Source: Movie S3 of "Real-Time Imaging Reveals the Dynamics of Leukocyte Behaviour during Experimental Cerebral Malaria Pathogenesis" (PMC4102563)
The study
The authors use 2-photon intravital microscopy through an open-skull cranial window to film leukocytes in the superficial (pial) brain vessels of living, anaesthetised mice infected with Plasmodium berghei ANKA, a model of cerebral malaria.

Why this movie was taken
It is one of a set used to compare leukocyte behaviour in brain vessels of uninfected and infected mice. This one is from an infected MacGreen (c-fms-GFP) mouse; the disease stage is not stated for this file. Green: GFP, in the circulation mainly in monocytes and granulocytes, and also in myeloid cells around vessels. Red: TRITC-dextran injected to mark the blood vessels. Blue: second harmonic signal from extracellular matrix fibres. Single x-y plane, one panel, scale bar 100 µm. The printed clock runs from 0 to 8.3 s, but the methods give 1 frame per second and at least 120 frames per recording, so true timing is uncertain.

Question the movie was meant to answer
How do GFP-positive leukocytes behave in a brain vessel of an infected mouse (flowing, rolling or stationary), and how many interact with the vessel wall?

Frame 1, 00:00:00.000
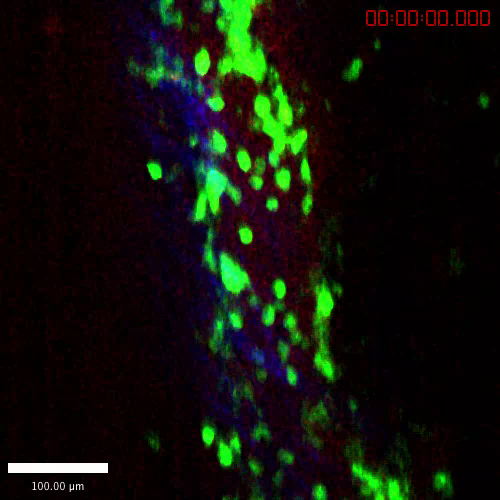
This is a pial vessel on the brain surface, about 100–120 µm across and probably a venule, in a mouse infected with *P. berghei* ANKA. TRITC-dextran marks its plasma only faintly, and matrix fibres giving second harmonic signal run obliquely from one flank across the vessel, so the plane probably grazes the vessel roof rather than the open lumen. In the uninfected companion movie, leukocytes pass as brief streaks through a bright lumen and hardly touch the wall. In other work, this infection raises ICAM-1, VCAM-1 and P-selectin in the brain [PMC3118350], so monocytes and other leukocytes can roll and then arrest through integrins. The movie asks which c-fms-GFP cells flow, roll or stay put.

The vessel already holds many GFP-positive cells. Compact, rounded cells of roughly 12–17 µm, the size expected of monocytes or granulocytes, are scattered across the lumen region, probably many of them on the vessel wall lying in this plane. Their sharp outlines suggest slow or arrested cells, since fast-flowing ones would smear during the scan, but one frame cannot prove adhesion. Elongated and merged GFP-positive bodies line both margins; they could be spread or clustered leukocytes, or perivascular macrophages outside the endothelium, since GFP-positive cells also line the vessel in the uninfected movie. GFP alone cannot separate these, so persistence and displacement will be the test.

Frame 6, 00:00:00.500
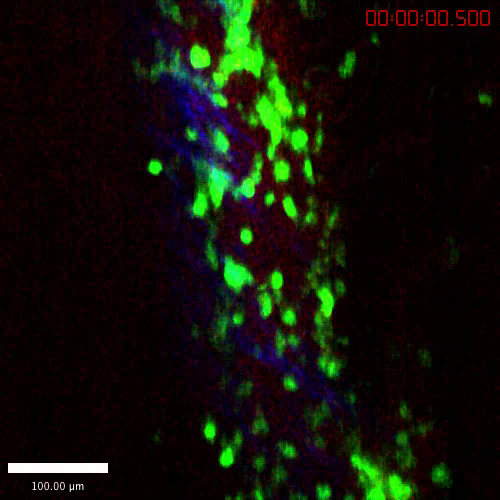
Most GFP-positive cells hold their places on or beside the vessel, while a few travel along it slowly enough to suggest rolling. The isolated round cell in the central clearing and the cells beside the matrix fibres return in every frame. The large bodies at both margins also persist, and the small shift they share is tissue motion. This favours firm adhesion for the round cells, though the marginal bodies could still be perivascular macrophages.

By contrast, a GFP-positive cell appears against a stationary round cell near the far margin and then separates from it by about 10–13 µm in one frame, heading away from the large cluster. A round cell closer to the fibre-lined flank advances about 13 µm, nearly halts, then jumps about 20 µm the same way and overlaps a neighbouring body. Farther along, another round cell creeps about 10 µm. Steps of 10–20 µm per frame would mean 10–20 µm/s at one frame per second, within the range reported for rolling in other vessels (about 7 µm/s in inflamed and 60 µm/s in unstimulated mesenteric veins [PMC3919751]), but about tenfold faster by the printed clock. Probably selectin or VCAM-1 bonds form and break under flow, while integrin bonds hold the stationary cells.

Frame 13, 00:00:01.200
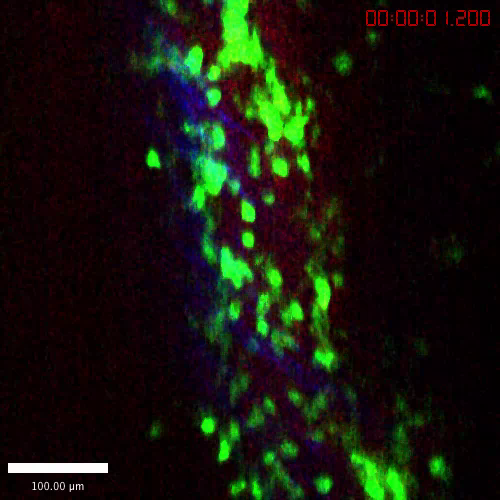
The infected vessel is slowing leukocytes as well as carrying them. The cell beside the fibre-lined flank leaves the body it overlapped, moves about 13 then 6 µm, and drops to a creep behind the round clearing cell. Neither is arrested: against cells that hold, each then advances about 10 µm over the rest of the interval, and the gap between them narrows only from about 30 to 25 µm.

The traveller from the far margin makes one leap of about 45 µm, then steps of roughly 18, 18, 11, 11 and 7 µm, and reaches a group of slow cells at about 3 µm per frame. This gradual braking fits a cell regaining contact with the wall and rolling ever more slowly, probably on selectin or VCAM-1 bonds.

A third GFP-positive cell emerges beside a member of that group and slips away. If the dimmer body seen farther on is the same cell, it covers about 90 µm in very uneven steps, one of nearly 40 µm. Beyond it, a round cell hops about 14 µm and then creeps. Most other cells keep their places, strengthening the case for adhesion, probably by integrins on ICAM-1 or VCAM-1.

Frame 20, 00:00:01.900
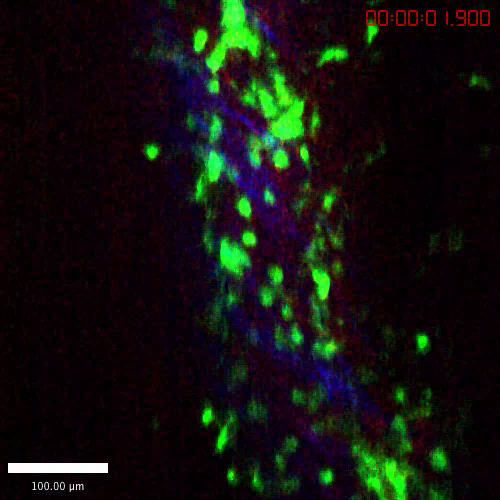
The infected vessel keeps its adherent cells, while a smaller set continues to slip downstream. In the clearing, the cell that braked earlier and its round neighbour both creep: set against marginal cells that hold, the leader advances about 8 µm and the follower about 5–7 µm. The small cell beside them gains about 6 µm. This could be slow rolling on bonds that keep breaking, although tissue distortion may account for some of it; full integrin-mediated arrest does not fit.

Farther along, the traveller from the far margin now lies against a member of the slow group and then passes it. It nearly halts at first, then slides about 34 µm in steps of about 3–8 µm, while the neighbour it passes gains only about 5 µm. Such stop-and-go motion beside a much slower cell suggests that each cell's own bonds set its pace.

Several GFP-positive cells outside the main vessel brighten or look elongated, while others fade beside the fibres. Because the matrix signal changes too, the focal plane has probably shifted through the tissue, so these changes do not show recruitment, detachment or cell spreading.

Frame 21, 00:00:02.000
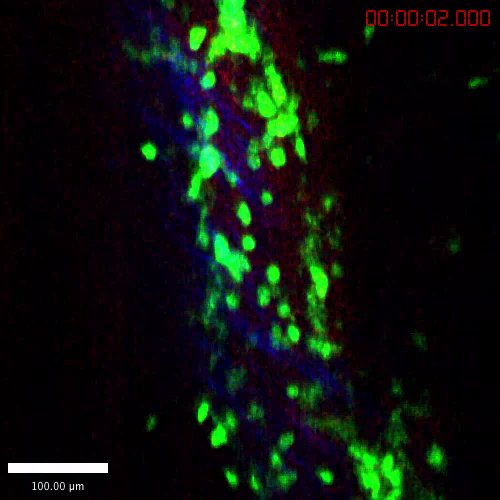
Most captured leukocytes still hold, but the two round GFP-positive cells in the clearing both edge downstream. The one that braked earlier advances about 7 µm relative to cells that hold, and its downstream neighbour about 5 µm, while the small cell beside them gains only 1–2 µm. Part of this is rebound from tissue distortion, because both cells had sat back slightly in the preceding frame; over the last two steps together they gain only about 3–4 µm. The remainder continues their creep and fits slow rolling, probably on selectin or VCAM-1 bonds that fail before integrins secure the cell.

The group farther along moves only with the tissue, and the traveller that had slid past one of its members gains no ground in this step, consistent with a pause.

Cells beside the fibres brighten while some across the vessel fade, so the focal plane has probably shifted again. It now separates part of the marginal cluster into distinct bodies, suggesting several abutting cells; their position inside or outside the endothelium remains unresolved.

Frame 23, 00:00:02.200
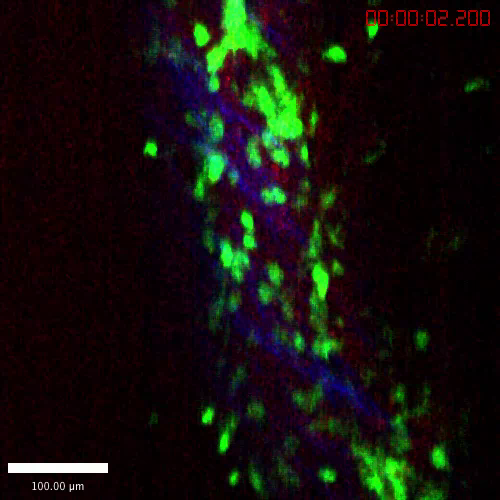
The infected vessel is still intermittently braking leukocytes, and the two round GFP-positive cells in the clearing now close up. The cell that braked earlier keeps creeping downstream, about 9–10 µm relative to the small held cell nearby. Its round neighbour barely advances by the same reference, so the gap between their centres shrinks from roughly 29 to 21 µm and they nearly touch. This supports slow rolling for the upstream cell. The neighbour's return to near-standstill suggests that its own creep is stop-and-go, probably because bonds to the endothelium alternately hold and fail.

A second GFP-positive body appears abruptly against the small held cell, much as a travelling cell did at the start. It is probably a leukocyte arriving from upstream and slowing there, but no approach is visible, so it could have entered the focal plane from another depth.

Farther downstream, several held cells dim while the matrix signal changes, so their fading cannot be read as detachment. The marginal bodies remain in place.

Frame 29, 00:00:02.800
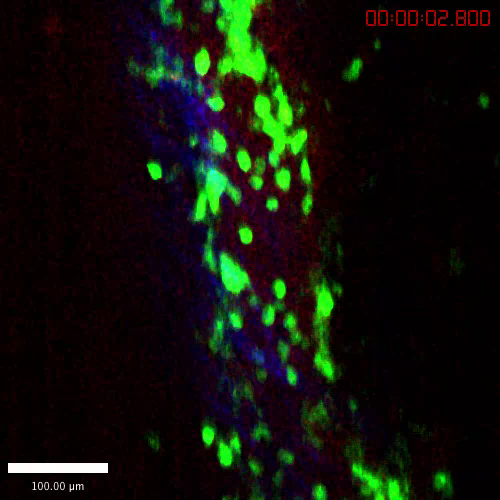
The infected vessel is still letting leukocytes brake and slip. The GFP-positive body that appeared against the small cell now leaves it and moves downstream. Their separation grows from about 11 to 35 µm in unequal steps of roughly 8, 6, 2 and 9 µm, so it was probably a travelling cell rather than part of its neighbour brought into focus. These uneven steps beside a nearly fixed cell fit rolling, as selectin or VCAM-1 bonds form and fail under flow.

Near the far margin, another GFP-positive cell emerges against a held round cell and creeps about 6 µm, staying roughly 20–25 µm from its centre. In the clearing, the two round cells close their remaining gap and form one elongated outline, because the leader stays nearly still while the follower advances about 7–10 µm. They may simply touch or overlap; the movie does not show bonding between them.

The recording then restarts: the last frame is identical to the opening one, with every cell back at its starting place. The 20 µm jump and sharper outlines therefore undo slow drift and are not tissue motion, detachment or new arrest.

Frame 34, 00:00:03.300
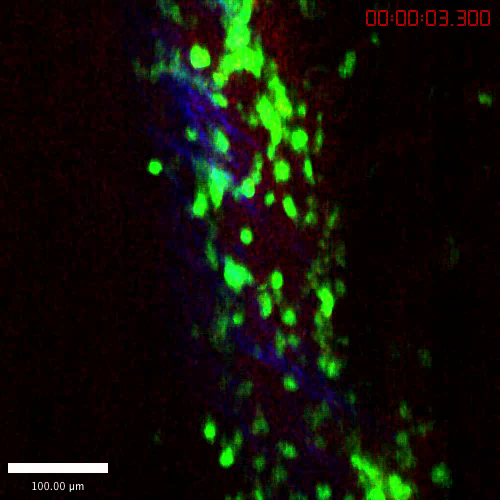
The infected vessel shows its opening events again, because the recording has looped, so no new leukocyte is released here. As at 0.5 s, a GFP-positive cell emerges against the downstream side of a held round cell near the far margin and then moves about 13 µm farther from it in one frame, passing the small cell nearby. No upstream approach is seen. It was either a cell braking there from the stream or one already tethered and hidden by its neighbour, and its departure fits rolling on short-lived adhesive bonds.

Nearer the fibres, a round cell creeps toward the cell in the clearing, narrowing their gap from about 76 to 60 µm, mostly early, with a near-halt midway. Slow rolling with a pause is likely. In the last frame it joins a bent, elongated outline about 20 µm farther along. A faint elongated body already lay beside its path, so overlapping neighbours are more likely than one cell stretched by shear.

The clearing cell keeps its place relative to the vessel through these frames, so it is paused or adherent for now, while a round cell farther along creeps about 10 µm.

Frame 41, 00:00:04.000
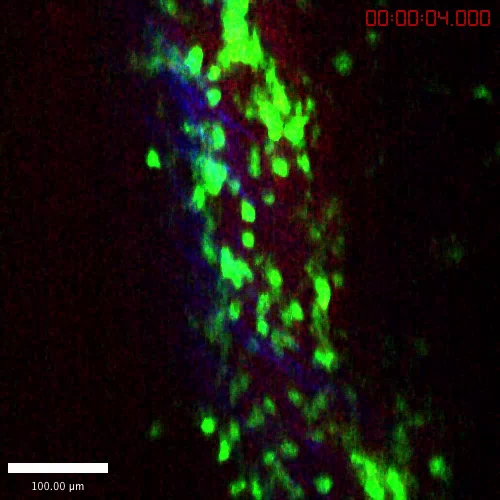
The infected vessel carries one leukocyte quickly, then slows it, while neighbouring cells barely move; this replays the events that ended at 1.2 s. The GFP-positive cell that had just left the far margin advances about 45 µm in one step, then about 18, 18, 11, 11 and 7 µm, and comes alongside a group of slow cells at about 3 µm per frame. The long step suggests its adhesive bonds briefly failed, and the progressive slowing suggests that wall contact was regained. It is not arrested within this interval.

The bent body nearer the fibres separates into an elongated body that stays behind and a compact cell that moves on, so it was overlapping neighbours rather than one stretched cell. The compact cell closes on the clearing cell from about 48 to 30 µm, mostly in one step, then nearly matches its pace at 25–29 µm.

The clearing cell itself creeps about 10 µm against cells that hold, which favours slow rolling over firm arrest. In the slow group, a further GFP-positive cell breaks away and probably slips about 90 µm downstream, if its dimmer image is followed correctly.

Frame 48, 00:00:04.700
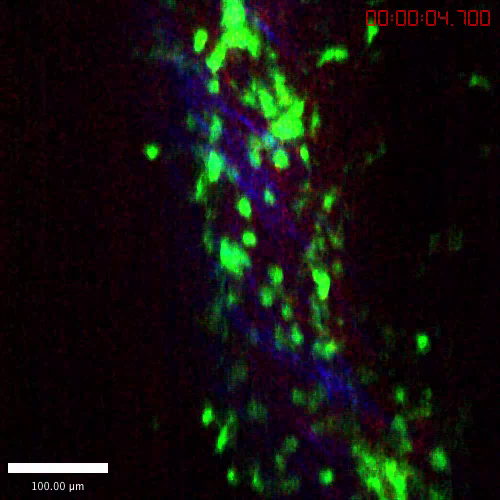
The infected vessel keeps its leukocytes in slow, interrupted motion, replaying the interval that ended at 1.9 s. The clearing cell creeps on about 8 µm relative to cells that hold, and its compact follower about 5–7 µm, so their gap opens slightly. Neighbours under similar flow thus move at slightly different paces, probably because each rolls or pauses on its own adhesive bonds. The small cell beside them also advances about 6 µm, so it too is creeping rather than firmly held.

The main movement lies farther downstream. The cell that had braked from the far margin nearly halts against a member of the slow group, then slips past it and slides about 34 µm, while that neighbour gains only about 5 µm. Its braking was therefore a slowing of rolling and not arrest.

Outside the vessel, one GFP-positive cell gains an elongated outline and another brightens in place. As the matrix signal also changes, these are probably depth effects rather than crawling or recruitment.

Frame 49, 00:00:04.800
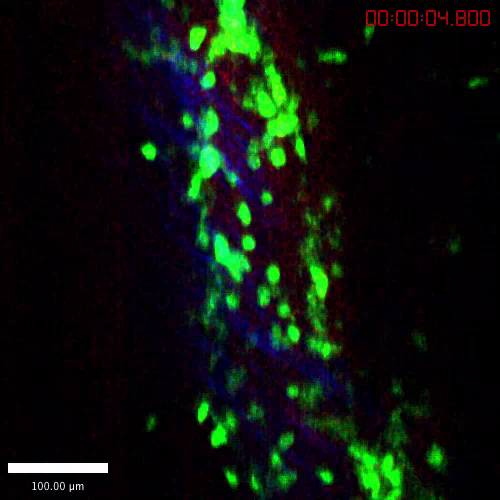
The infected vessel holds most of its leukocytes, while the two round cells in the clearing edge downstream in the same step already shown at 2.0 s. The clearing cell advances about 5 µm and its compact follower about 7 µm, so their gap closes slightly, from about 32 to 30 µm. Part of this is the vessel springing back from a local distortion that had held both cells back one frame earlier, so the true creep is only a few micrometres. That is still compatible with slow rolling, with adhesive bonds failing again before integrins secure the cells. The small cell beside them shifts only 1–2 µm, and the group farther downstream moves with the tissue, its recent traveller pausing.

GFP-positive cells along the fibre-lined flank brighten while one outside the opposite flank fades, which fits a focal shift rather than recruitment or loss. The sharper view shows distinct oval and elongated bodies in the upstream marginal cluster, strengthening the case for several abutting leukocytes or perivascular macrophages.

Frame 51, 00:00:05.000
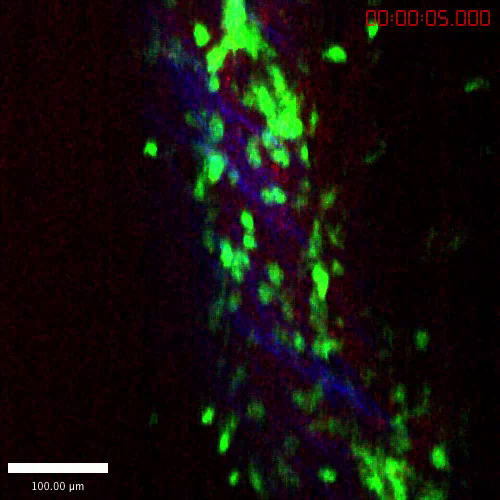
The infected vessel keeps leukocytes in stop-and-go rolling, in frames already shown up to 2.2 s, so no further cells are involved. The compact follower catches up with its neighbour in the clearing: measured from the isolated cell outside the vessel, it advances about 9 µm while the leading clearing cell stays almost still. Their gap narrows from about 30 to 21 µm, mostly in the second step, leaving them nearly touching. The leader's standstill is probably a pause on adhesive bonds, since it crept on in the frames before.

A second GFP-positive body appears abruptly about 11 µm beside the small creeping cell. It is probably a rolling leukocyte braking there, but no approach is visible and it could have come into focus from another depth.

Farther downstream, the cell that slid past the slow group is still inching on, about 5 µm over the two steps. It and several neighbours dim as the matrix strand sharpens, which favours a focal shift over detachment.

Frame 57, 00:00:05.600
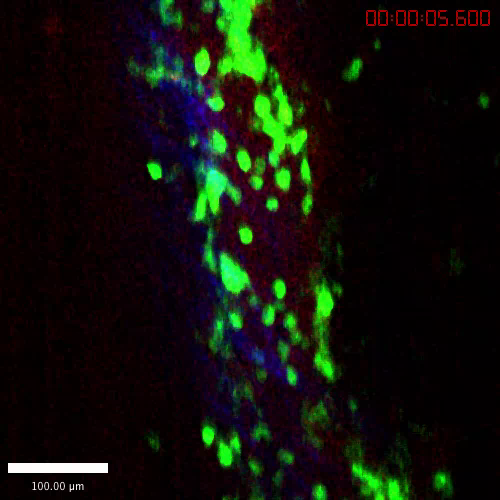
The infected vessel shows rolling again through a replay of the same cells. The GFP-positive body beside the small cell slips downstream, its separation growing from about 11 to 35 µm in uneven steps of roughly 8, 6, 2 and 9 µm. Another cell emerges against a round cell near the far margin and creeps about 6 µm. The two clearing cells merge in outline, then every cell returns to its opening position. The printed clock has run on unbroken through both restarts, so it times playback and cannot be the acquisition time.

One sequence of 27 distinct frames therefore supports the biology. A minority of leukocytes rolls in stop-and-go fashion, probably on selectin or VCAM-1 bonds: the far-margin traveller covers about 170 µm while slowing throughout, the clearing follower about 85–90 µm, and the leader only about 20–25 µm. Most others hold. No GFP-positive cell crosses as a flow streak, unlike in the uninfected companion movie, although a plane grazing the wall would miss cells in mid-stream. The marginal bodies and the isolated outside cell are recognisable at both ends of the sequence, fitting firm adhesion or perivascular residence over that period only.

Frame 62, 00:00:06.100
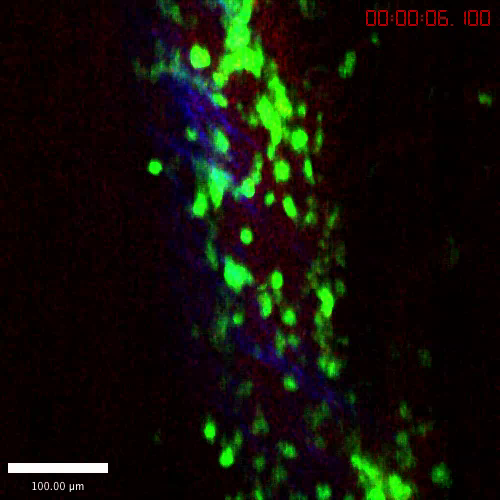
The vessel shows the same leukocytes a third time. A GFP-positive cell again emerges against the downstream side of the held round cell near the far margin and moves about 13 µm farther from it in the last step. Near the fibres, the round cell again closes on the clearing cell from about 75 to 60 µm, stalls, then overlaps the elongated body beside its path. A round cell farther downstream creeps about 10 µm. These steps match the intervals ending at 0.5 and 3.3 s.

Taken as one sequence, a few leukocytes slip past neighbours that hold, which probably reflects differences in adhesive bonds. The bent outline separated into two bodies in the earlier passes, so it is best read as overlapping cells.

At one frame per second, the sequence covers about 27 s, slightly under the 30 s used in a comparable pial-vessel study to call a leukocyte adherent [PMC3118350]. The printed clock, which counts playback frames, cannot settle this. Firm arrest therefore remains likely but unproven.

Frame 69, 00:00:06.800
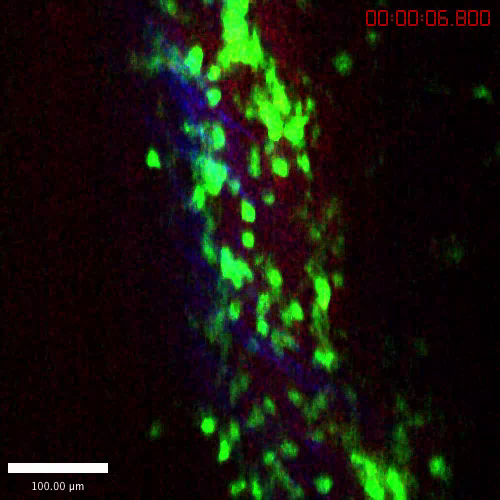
The infected vessel again carries one leukocyte fast and then brakes it while its neighbours scarcely move. These are the events of the intervals ending at 1.2 and 4.0 s replayed, so they add no new cells to the count. The GFP-positive traveller advances about 45 µm in one step, then roughly 18, 18, 11, 11, 7 and 3 µm, coming alongside the slow cells downstream.

At one frame per second its longest step equals about 45 µm/s, inside the rolling range seen in other vessels, where unstimulated mesenteric veins give about 60 µm/s and inflamed ones about 7 µm/s [PMC3919751]. Slower later steps of 3–11 µm resemble the inflamed case, so this is probably rolling that begins with a brief skip. If the frames were really taken ten times faster, free flow would remain possible for that step. Truly flowing leukocytes would mostly escape tracking here, so the movie cannot give the fraction that interacts with the wall.

The bent body resolves into a compact cell that closes on the clearing cell, then stays about 25–31 µm behind, both creeping about 10 µm. Farther on, another cell breaks from the slow group and slips away in uneven steps.

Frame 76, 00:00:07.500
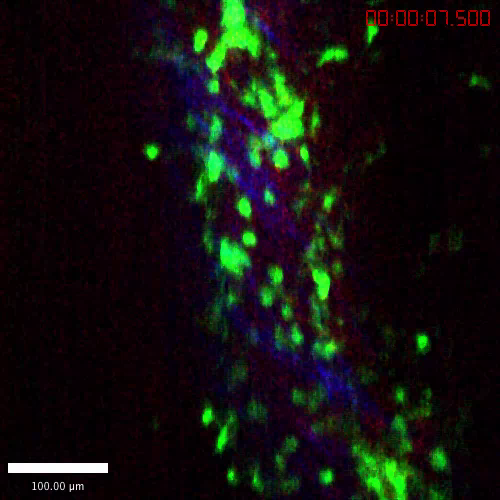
The infected vessel keeps its slow cells slipping against the wall, in what is again a replay of the intervals ending at 1.9 and 4.7 s. The largest movement is that of the far-margin traveller, which passes a slower neighbour and slides about 34 µm in steps of about 3–8 µm. The clearing cell advances about 8 µm relative to marginal cells that hold, and its follower about 5–7 µm. Their gap opens slightly; this direct comparison is firmer than the outside reference, because tissue distortion briefly shifts several cells together by about 5 µm.

The small cell beside them also advances about 6 µm while the large cells nearby move with the tissue. At one frame per second the clearing cell averages about 1 µm/s over the sequence and the small cell about 0.5 µm/s. Monocytes patrolling the wall move at roughly 0.15–0.6 µm/s [PMC5742122], so crawling cannot be excluded for the slowest cells. However, every displacement runs downstream, which favours slow rolling, in which other work implicates partly activated integrins [PMC8417109].

The elongating and brightening cells outside the vessel repeat the earlier depth changes.

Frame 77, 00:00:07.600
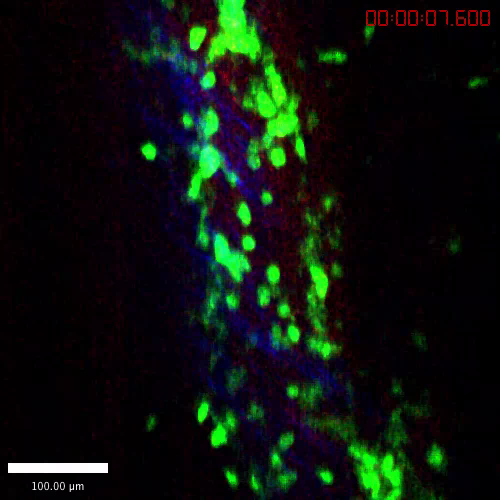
The infected vessel keeps its two clearing cells edging along the wall, in the same step already shown at 2.0 and 4.8 s, so this pass adds no new cells or events. The follower advances about 7 µm and the leader about 5 µm, closing their gap from about 33 to 30 µm. Since local distortion had held both back one frame earlier, only a few micrometres of this is real creep. The small cell beside them moves only 1–2 µm and the group downstream shifts with the tissue, so no common surge of flow is pushing the cells along; each cell's adhesive bonds probably set its pace.

Along the fibre-lined flank, cells brighten as others across the vessel fade, again a depth change. The large GFP-positive cell there now appears joined to a small body by a thin extension lying along the matrix fibres. This could be a process of a perivascular macrophage, which would favour a position outside the endothelium, but two abutting cells would look the same.

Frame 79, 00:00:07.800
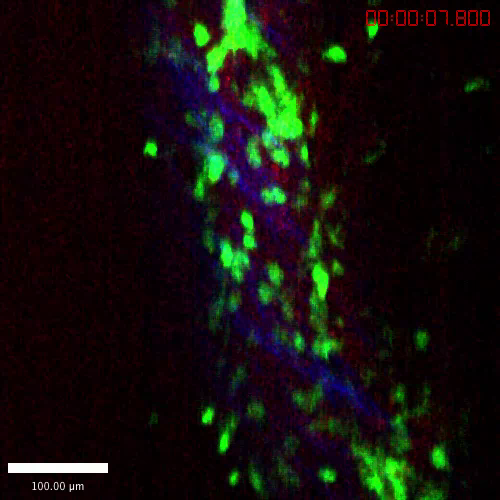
The infected vessel lets one cell roll on while its neighbour pauses, and this is the step of the intervals ending at 2.2 and 5.0 s replayed. Measured from the isolated outside cell, the follower advances about 9 µm and the leader hardly at all. Their gap closes from about 30 to 21 µm, mostly in the second step, so the leader's adhesive bonds probably hold while the follower's give way.

The second GFP-positive body again appears about 11 µm from the small "held" cell within one frame, and no neighbouring cell vanishes to supply it. Because earlier passes show it slipping away downstream, it was most likely a leukocyte arriving quickly and braking, although entry from another depth is not excluded.

The thin link I noted at 7.6 s along the matrix fibres fades, leaving the small body separate from the large cell. This weakens the reading of a macrophage process, but a focal shift could hide one.

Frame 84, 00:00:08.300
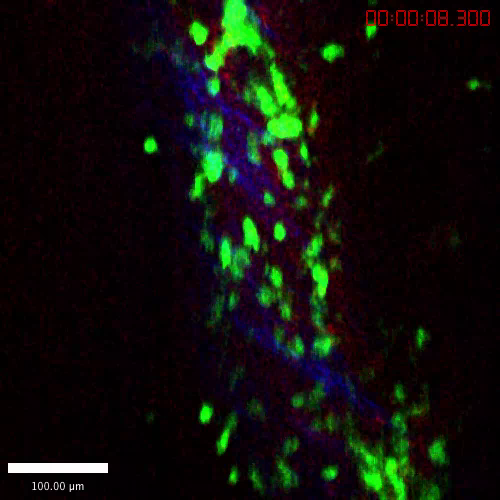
The infected vessel lets a braked leukocyte go again as the third showing of the sequence finishes, matching the intervals ending at 2.8 and 5.6 s. The GFP-positive body beside the small cell rolls away, their separation growing from about 11 to 35 µm in steps of roughly 8, 6, 2 and 9 µm, probably as short-lived adhesive bonds fail unevenly under flow. The clearing cells close into one elongated outline as the follower reaches its paused leader. Near the far margin another leukocyte emerges against a round cell and creeps about 6 µm, staying roughly 20–25 µm from its centre. The last two frames are near-duplicates, so their stillness is not arrest.

For this mouse, most resolvable c-fms-GFP cells hold, about six creep and four travel farther, consistent with an activated endothelium. No cell crosses as a flow streak, whereas the uninfected companion movie shows streaks through an otherwise clear lumen. Because this plane probably lies close to the wall, the flowing fraction, lasting adhesion and the perivascular share remain unmeasured.

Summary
In this infected mouse, a pial vessel, probably a venule, holds many c-fms-GFP cells on or beside its wall while a few slip downstream. The file repeats one sequence of 27 distinct frames (0–2.8, 2.8–5.6, 5.6–8.3 s and onward), so later passes add no new cells. The printed clock runs on through the repeats and therefore times playback.

Within that sequence, one leukocyte leaves a held cell near the far margin (by 0.5 s), advances about 45 µm in one frame, then slows steadily and passes slow cells, covering about 170 µm in all. A cell beside the fibres jumps and then creeps behind a round clearing cell, merging with it in outline by 2.8 s. A third traveller probably slips from the downstream group by 1.2 s, and a fourth appears beside a small, slow cell at 2.2 s and rolls away by 2.8 s. Most other cells and the marginal clusters move only with the tissue.

In other work, infection raises ICAM-1, VCAM-1 and P-selectin in the brain [PMC3118350]. Probably selectin or VCAM-1 bonds brake the rolling cells and integrins hold the stationary ones; the movie shows no molecules.

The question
Partly answered. Of roughly 20–30 resolvable GFP-positive bodies, about four travel tens of micrometres and about six creep; the rest stay stationary or nearly so. The intervals ending at 0.5, 1.2, 1.9, 2.2 and 2.8 s show this; later ones are replays. No cell crosses as a flow streak, whereas the uninfected companion movie (S1) shows frequent streaks and few wall contacts, and the moderate one (S2) shows both streaks and wall-attached cells.

The movie cannot give the full number interacting with the wall. The plane probably grazes the vessel roof, so mid-stream cells may be missed, marginal bodies may be perivascular macrophages, and about 27 s at one frame per second falls just short of the 30 s adhesion criterion used elsewhere [PMC3118350].

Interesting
1. Travelling leukocytes become visible beside slower cells (by 0.5, 1.2, 2.2 and 2.8 s), and the best-followed one brakes gradually rather than stopping. Held leukocytes might capture others, or patches of endothelium might be especially adhesive. Low confidence in capture: few events, and entry from another depth is possible. Test with fast volumetric imaging, ICAM-1/VCAM-1 labelling and PSGL-1 or L-selectin blockade.

2. Neighbouring cells pause and advance independently, and the clearing follower catches its leader (2.2–2.8 s). Bond strength or cell type may set each pace. Companion movies report Ly6C but not Ly6G on such cells, so monocytes are likelier than neutrophils, though this vessel was not stained. Moderate confidence in the motion, low in the cause. Test with Ly6C labelling here, blocking antibodies and confirmed timing; at one frame per second, the slowest cells (0.5–1 µm/s) overlap monocyte patrolling speeds [PMC5742122].

3. GFP-positive bodies cluster at the margins throughout, and sharper frames split some into distinct bodies. They could be leukocyte aggregates that narrow the lumen, as leukocytes do in this infection in other work [PMC4256476], or perivascular myeloid cells, which line the uninfected vessel too. High confidence that they persist within the sequence, low in identity. Test with z-stacks, endothelial and CD206 labels, and flow measurements.

